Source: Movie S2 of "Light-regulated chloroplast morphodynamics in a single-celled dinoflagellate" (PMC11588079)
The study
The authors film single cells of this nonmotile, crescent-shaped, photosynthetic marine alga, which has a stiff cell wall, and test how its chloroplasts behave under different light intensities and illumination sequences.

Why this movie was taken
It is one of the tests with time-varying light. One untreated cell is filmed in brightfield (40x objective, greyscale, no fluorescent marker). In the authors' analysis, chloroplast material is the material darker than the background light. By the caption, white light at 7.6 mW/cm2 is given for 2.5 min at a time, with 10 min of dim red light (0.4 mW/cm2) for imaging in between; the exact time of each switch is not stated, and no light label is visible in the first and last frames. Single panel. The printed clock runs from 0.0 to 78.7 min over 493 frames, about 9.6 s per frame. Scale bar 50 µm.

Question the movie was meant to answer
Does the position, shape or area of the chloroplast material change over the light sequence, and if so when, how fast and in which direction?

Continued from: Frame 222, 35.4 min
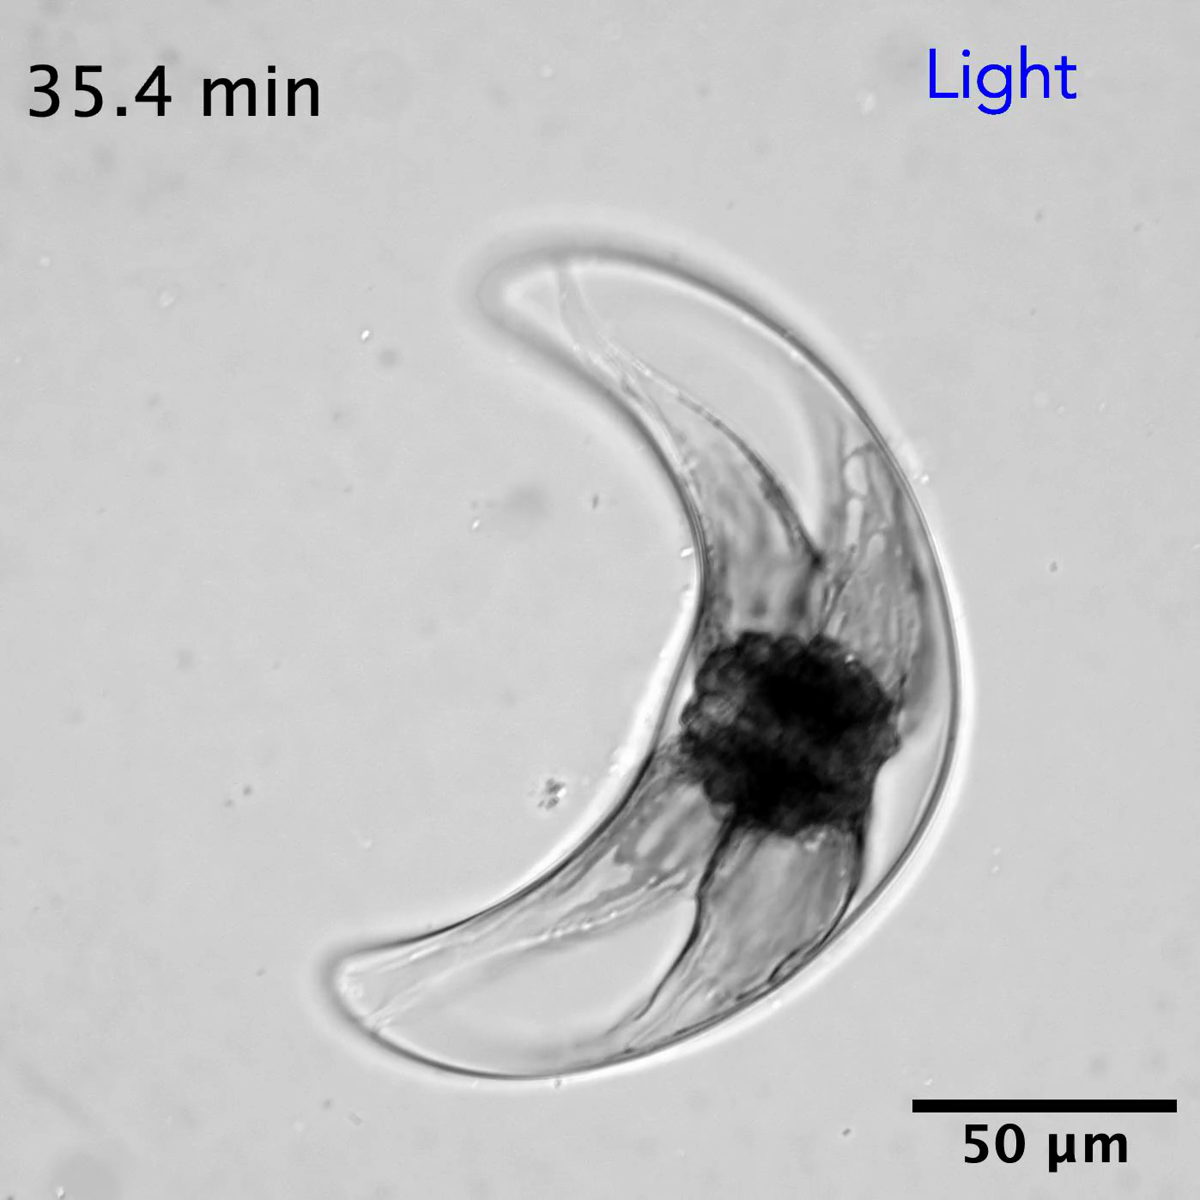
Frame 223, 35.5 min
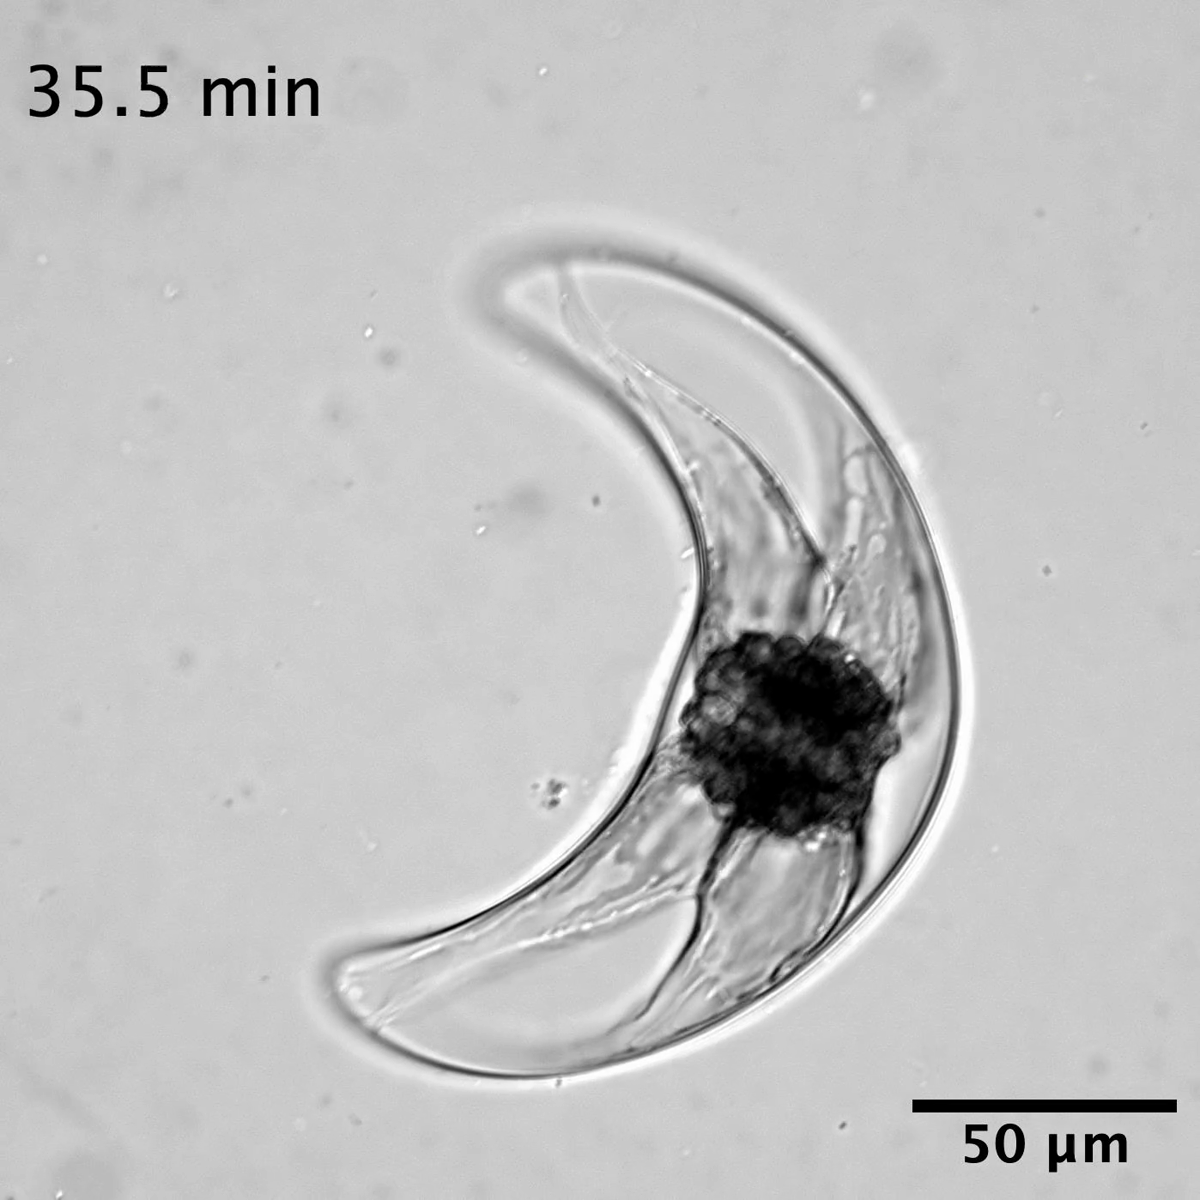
The third white-light exposure has just ended, and the cell carries its contracted chloroplast network into dim red light without an immediate reversal. Thick strands still separate the same elongated gaps beside the concave wall in the lower arm, the rounded gaps on the convex side keep their shapes, and the outer arms stay pale. As after the second pulse, the contraction persists at least for seconds once the stimulus is gone, so holding the chloroplasts near the centre does not depend on the white light from second to second. The strands toward both tips also remain slender, so their thinning was not produced by the white illumination alone, though a focus change is still possible.

The central mass stays anchored, with its width and marginal lobes matching across the step. Its interior lobes and bright edge granules stand out more, but this follows the lighting switch and does not show loosening. Ten seconds is too short to judge the slow re-extension seen after earlier pulses.

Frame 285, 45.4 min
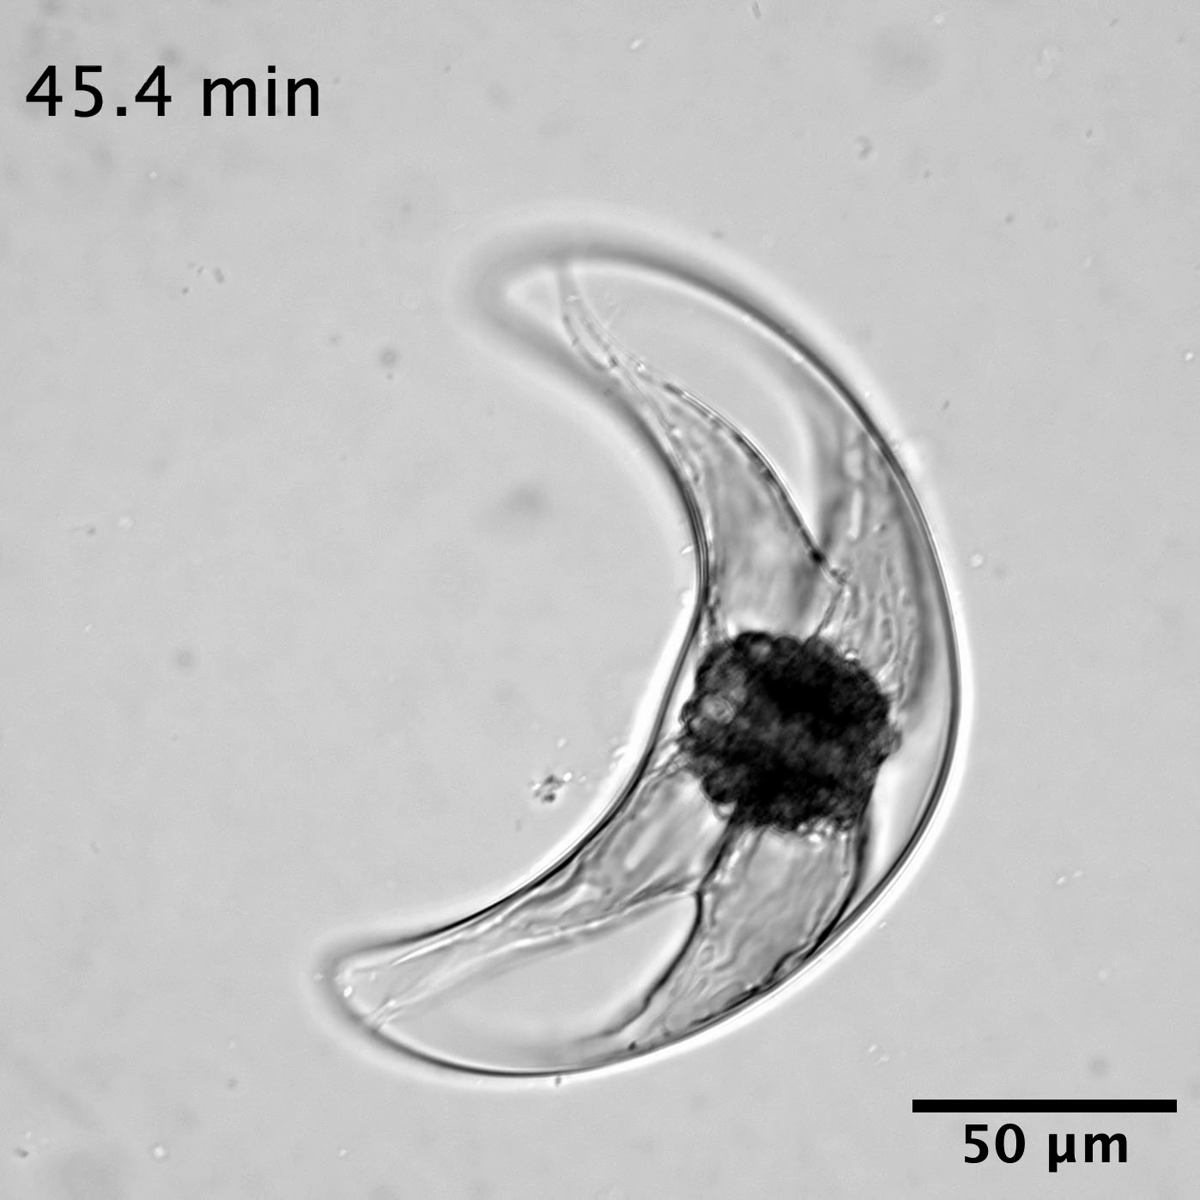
The cell re-extends its chloroplast network over minutes in dim red light, for the third time. After about a minute without change, the arm material moves outward by about 2 µm on average by 45.4 min. Both arms darken 30–50 µm from the central mass, while the rim of the mass pales and its dark outline loses about 6% of its area. In the lower arm beside the concave wall, the elongated gaps persist at 37–39 min, then by about 40.5 min largely give way to finer, closer strands; the patches between the mass and the upper vacuole even out. The zone nearest the mass refills within a few minutes and the middle of the arm later, as expected of material advancing outward.

Ten minutes again restore most but not all of the upper-arm spread, and the lower tip is still nearly empty. The repeated sequence, inward in two minutes and outward over ten or more, suggests that a quick active pull alternates with slow spreading along the same strands. Strands toward the upper tip look more beaded again late in the interval, although focus may contribute.

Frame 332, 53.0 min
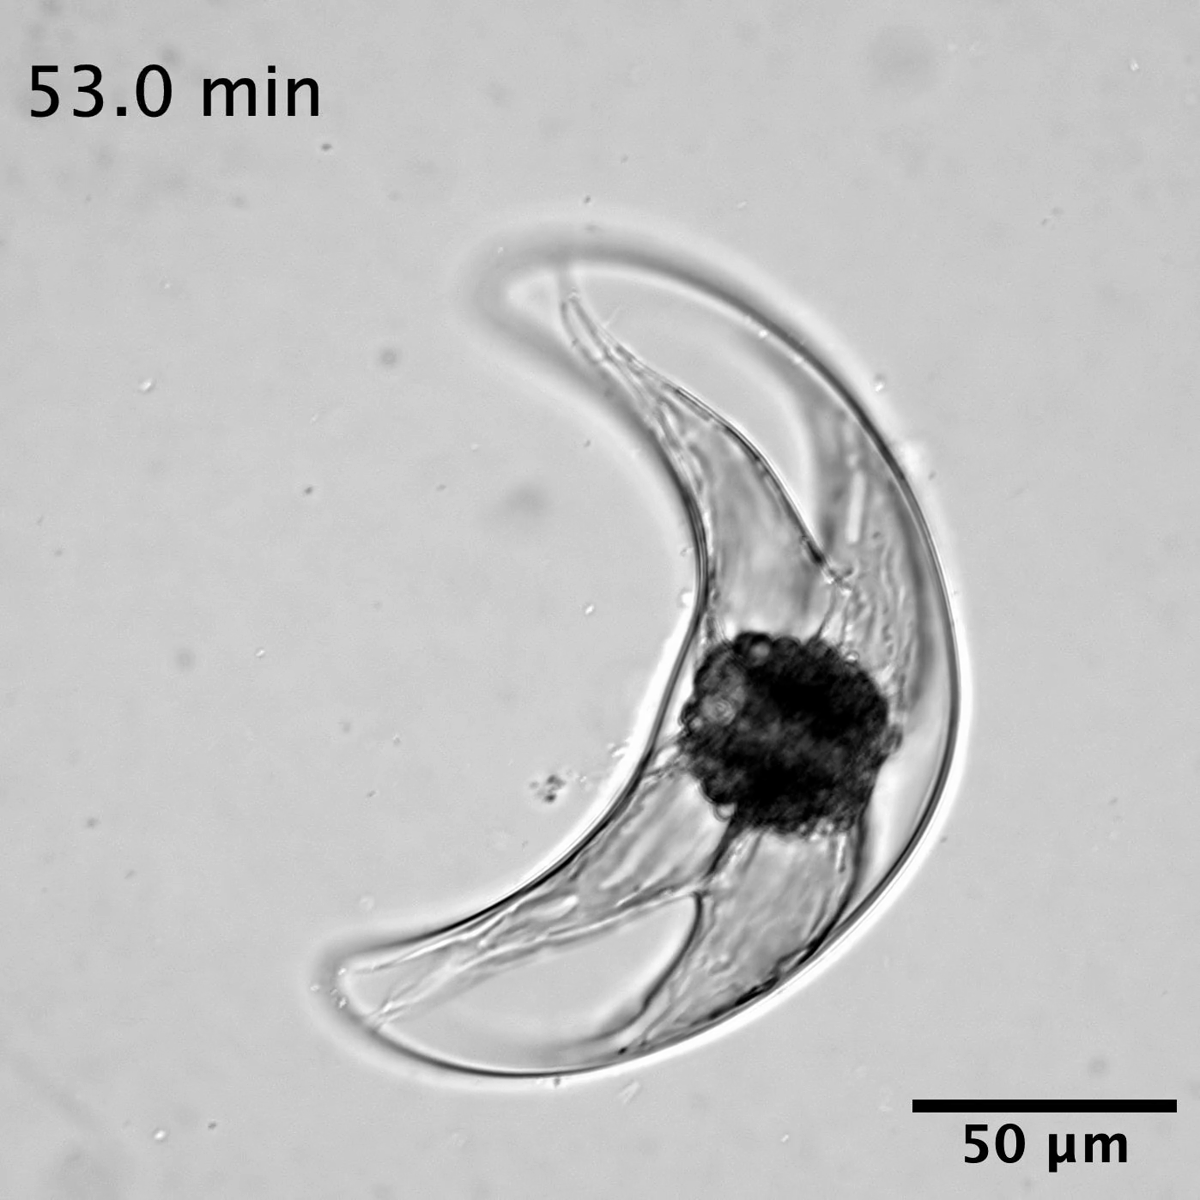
The cell uses a longer stretch of dim red light to complete the recovery that earlier pulses cut short. The previous pulses came about 12 minutes apart, so a fourth was due soon after 45.4 min, but no light label appears and no new contraction occurs. Chloroplast material in the arms moves outward by another 1–1.5 µm on average, and the zone beside the central mass pales by 7–9%. By about 52 min, some 16 minutes after the third pulse, the balance between outer and inner arm is back to its starting level in the upper arm, and it passed that level some minutes earlier in the lower arm. The lower tip is refilling but remains below its starting level. The retraction is therefore fully reversible through most of the cell, given more than the ten minutes allowed between pulses.

Without white light the network-wide contraction does not recur on its own, which makes this interval a useful control. Streaks and strands in the lower arm rearrange, and a slender pale slit sharpens on the convex side of the upper arm, so local gaps can persist without a pulse. The central mass stays about 40 µm wide, with slight repacking among the lobes of its lower margin.

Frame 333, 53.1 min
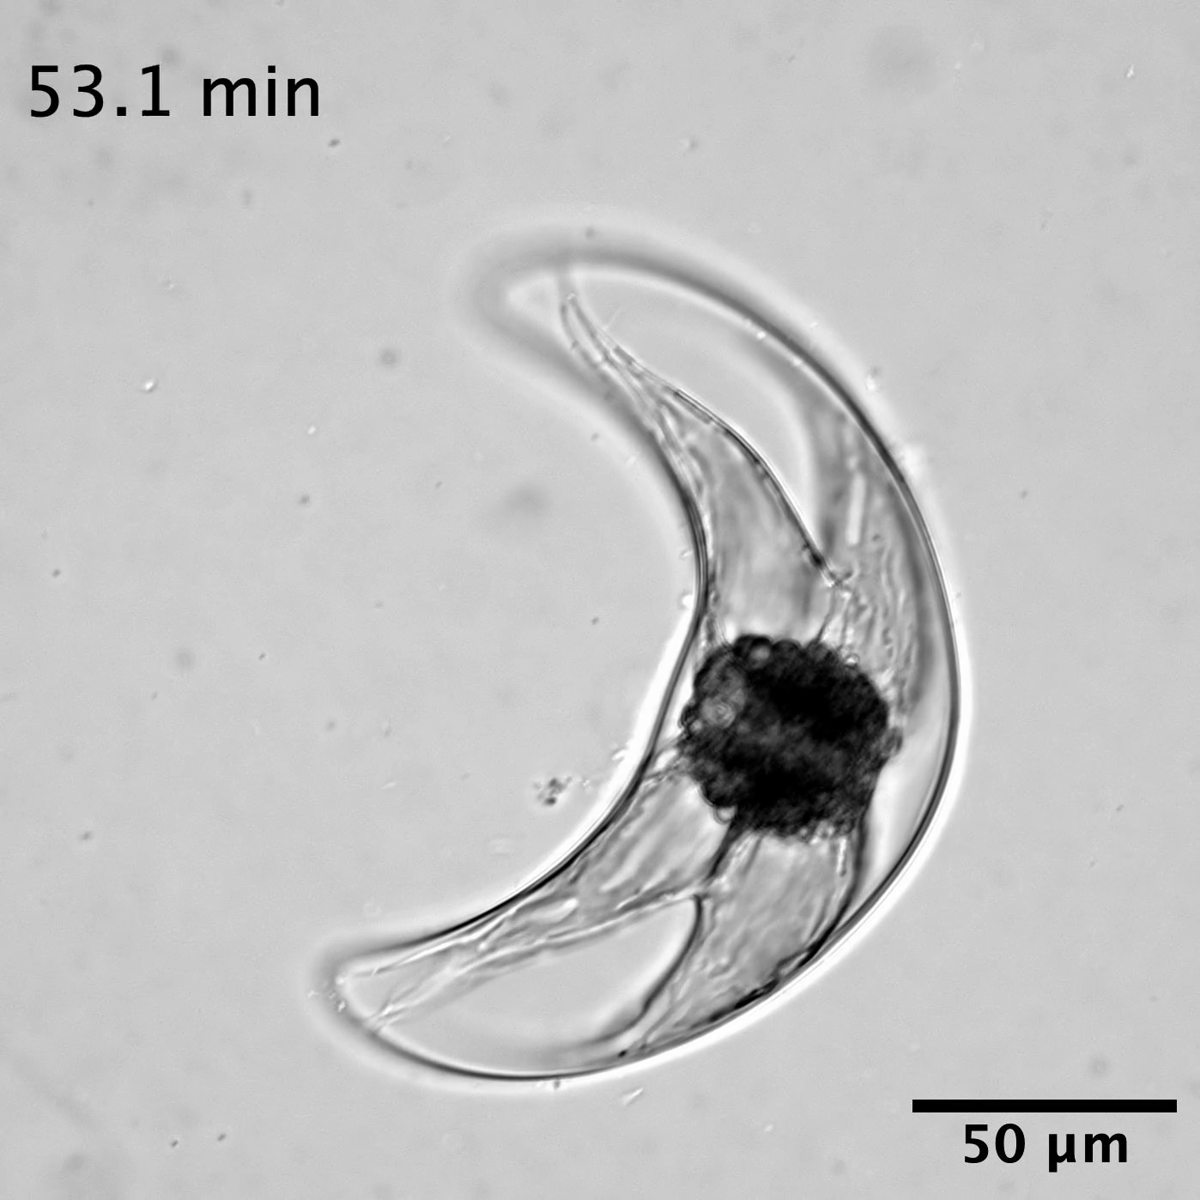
The cell shows no new chloroplast movement over this ten-second step, still in dim red light with no light label. The central mass holds its width of about 40 µm, its knobbly margin and individual landmarks, including the round lobe on its upper edge and the paler lobes facing the concave wall, and the re-extended arm strands keep their extent. The whole field jumps by about half a micrometre, walls and debris included, which is not transport.

The vacuole borders, the thick strand linking the mass to the lower vacuole and the pale slit in the upper arm all keep their shapes. Only the fine texture of the strands in the lower arm and around the base of the upper vacuole shifts slightly, no more than the ordinary traffic seen before. The step is too short to reveal slow spreading and adds little beyond showing that no new contraction has begun.

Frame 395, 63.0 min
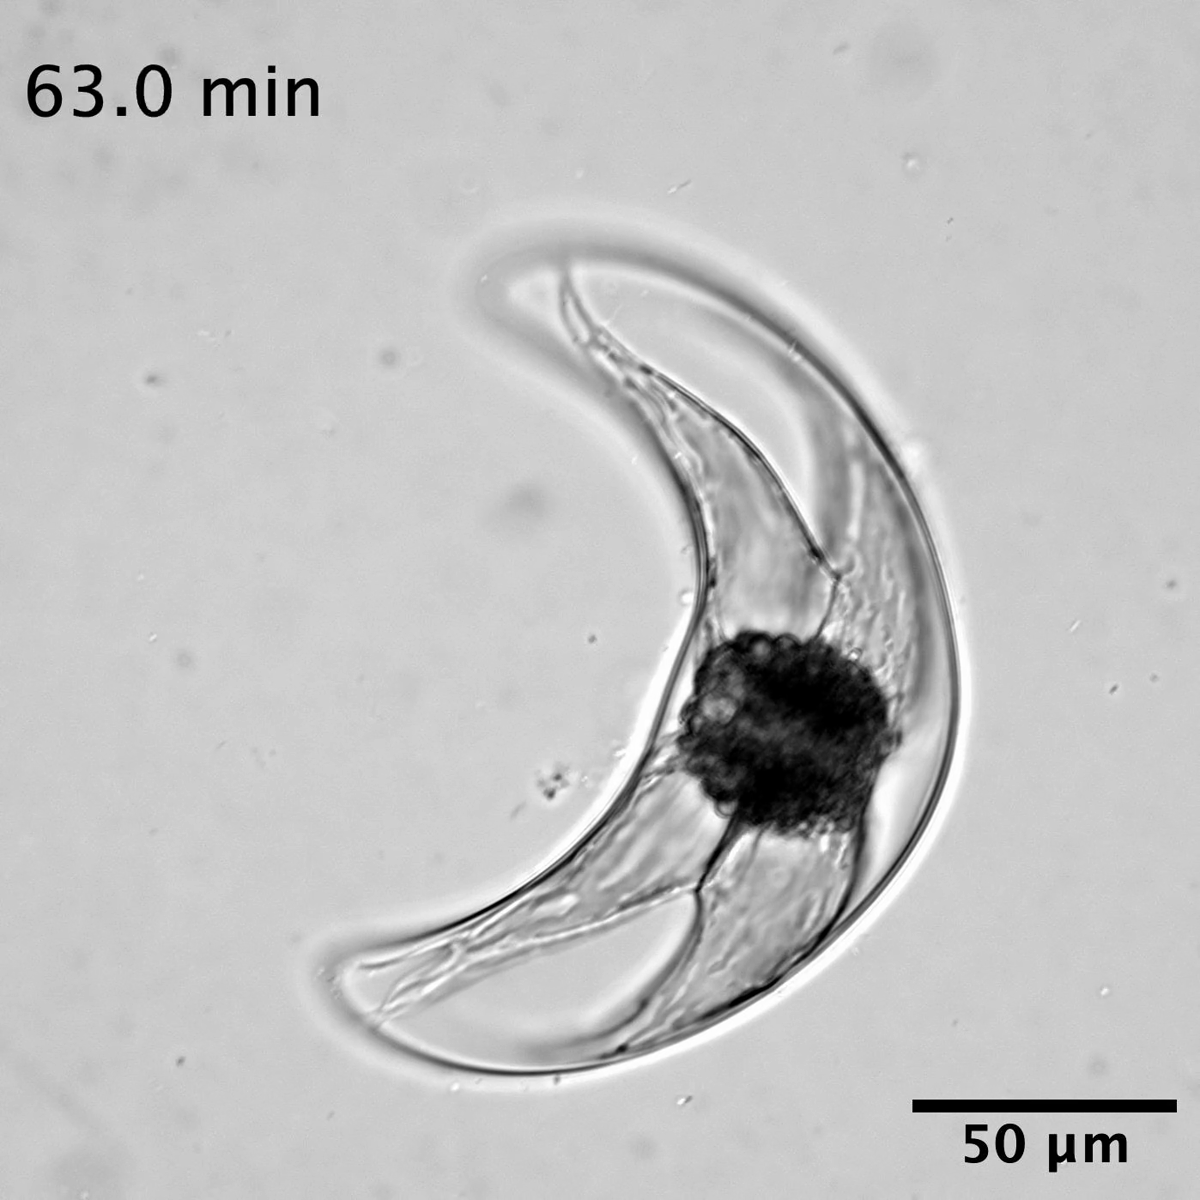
The cell continues to spread its chloroplast network toward the tips through another ten minutes of dim red light. The middle of both arms has levelled off at about its starting darkness or above, and the advance is now mainly at the ends of the cell: the lower tip, still nearly clear at 45 min, fills with distinct strands and passes its starting level at about 59 min. Some 27 minutes after the third exposure, the network is at least as extended as at the start. The tips emptied early under white light and refill last, as expected if material advances outward from the centre. Part of the sharper look of the tip strands could be a slow focus change.

Strands next to the central mass tidy up at the same time. The thick strand to the lower vacuole narrows and straightens, mostly by about 58 min, and the vacuole corner it meets becomes pointed; the granular cytoplasm below the upper vacuole resolves into a single thin strand. Straight strands pulling corners out of the vacuole border suggest tension along cytoskeletal tracks, probably as loose cytoplasm drains from them. The mass stays about 40 µm wide with most marginal lobes in place.

